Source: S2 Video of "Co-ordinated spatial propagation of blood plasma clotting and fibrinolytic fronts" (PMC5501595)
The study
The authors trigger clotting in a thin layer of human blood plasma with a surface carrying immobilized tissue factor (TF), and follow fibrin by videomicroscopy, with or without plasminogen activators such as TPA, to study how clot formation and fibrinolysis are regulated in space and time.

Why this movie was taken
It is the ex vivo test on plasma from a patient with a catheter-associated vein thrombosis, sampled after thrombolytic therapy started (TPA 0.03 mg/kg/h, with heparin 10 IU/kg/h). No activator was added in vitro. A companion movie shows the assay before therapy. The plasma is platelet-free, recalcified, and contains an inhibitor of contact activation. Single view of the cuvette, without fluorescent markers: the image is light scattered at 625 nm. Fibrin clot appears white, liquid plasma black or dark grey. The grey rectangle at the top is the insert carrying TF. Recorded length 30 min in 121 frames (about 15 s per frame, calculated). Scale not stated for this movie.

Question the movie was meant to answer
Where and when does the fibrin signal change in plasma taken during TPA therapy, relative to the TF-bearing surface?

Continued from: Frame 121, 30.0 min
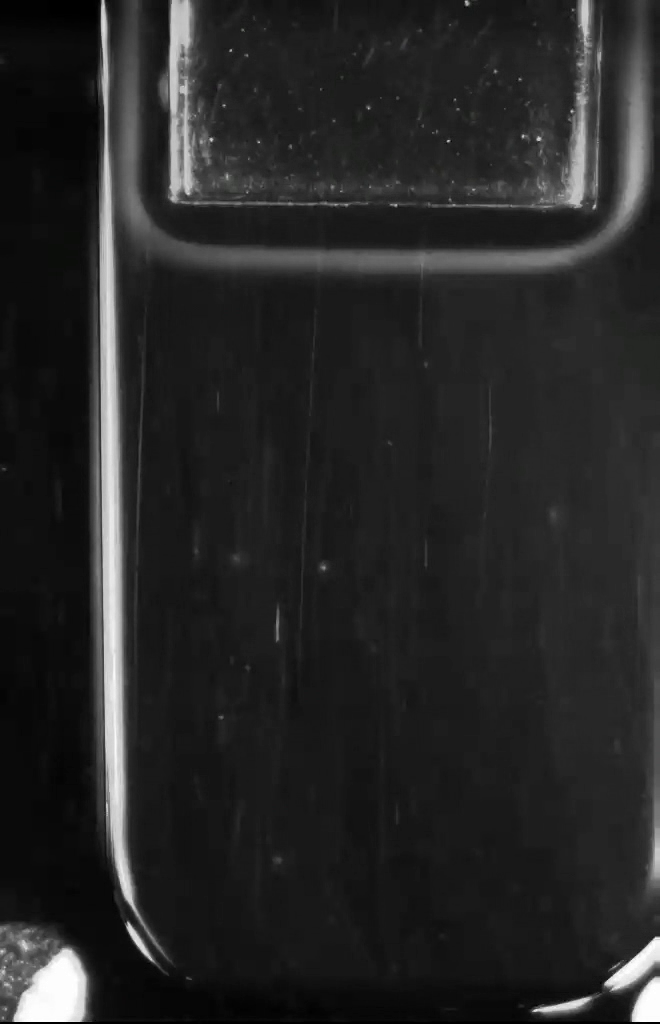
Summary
Immobilized TF starts thrombin production at the insert, and the fibrin made there becomes a substrate on which TPA can convert plasminogen to plasmin. Fibrin first becomes distinct along the TF surface at about 0.8 min, so heparin does not block initiation. The clot grows outward around the insert, fastest in the first minutes, then slows until roughly 12–15 min and afterwards advances at a low, nearly steady rate to the end. Plasma from before therapy shows fibrin equally early and also slows, but its front runs about twice as fast. Heparin-boosted antithrombin probably explains much of that difference.

From about 15.5 min, old fibrin just outside the TF-bearing edge loses scattering. Along the lower edge it is nearly as dark as liquid plasma by 20.2 min, and a trapped particle is freed by 21.5 min, so the mesh has lost its mechanical hold as well. A thin layer directly on the lower edge lags, fading almost completely along most of it by about 23 min, and the sides clear later. Lysis follows the clot outward while growth continues at the outer edge. By 30 min a continuous, dimming shell of younger fibrin survives, moving slowly away from TF, with mostly cleared plasma on its inner side and liquid plasma outside. Therapeutic TPA is the likely driver of lysis.

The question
The movie answers where and when clearly. Fibrin signal rises first at the TF surface (0.8–1.5 min) and spreads outward as a layer following the insert (7.2 and 14.8 min). It falls first in the fibrin just beyond that surface, from about 15.5 min, and the loss moves outward (17.8, 20.2 and 23.0 min), leaving a detached shell at 30.0 min. No separate clots appear in distant plasma.

The cause is answered only partly. Lysis without added activator fits TPA still active in the sample. The companion movie of plasma taken before therapy supports this: its clot keeps growing, reaches nearly twice the thickness by 30 min, and does not fade. That comparison covers the whole therapy and one patient, so it does not separate TPA from heparin. Without a scale, absolute speeds cannot be given, and complete clearance is not reached.

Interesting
First, lysis seems to follow fibrin age. Beyond the surface layer, fibrin at each distance survives about 14–17 min, depending on the signal level used, with little change from near TF to the shell. The lysis front would then slow simply because growth slowed earlier. I am fairly sure of this along the lower edge. The exception is the fibrin directly on that edge, which lasts about 20 min; local TAFI activation or firmer attachment could protect it, but neither is tested here. Repeating the measurement at several TPA doses, with and without a TAFIa inhibitor, would test both points.

Second, plasma beside TF does not re-clot after clearing. This is clearly seen, but its cause is uncertain: fibrinogen depletion, heparin or lost TF activity. Adding fibrinogen, neutralizing heparin or reusing the insert in fresh plasma would separate these.

Third, the outer edge keeps advancing during lysis, even after the fibrin that linked it to TF is gone. In other work, heparins spare the lag before fibrin appears but suppress later clot propagation (PMC12758956), which fits the slow front. Residual factors IXa and XIa, or thrombin released from fibrin, could sustain it. I am sure of the advance but not of its source. A fluorogenic thrombin substrate and factor XIa inhibition would help.

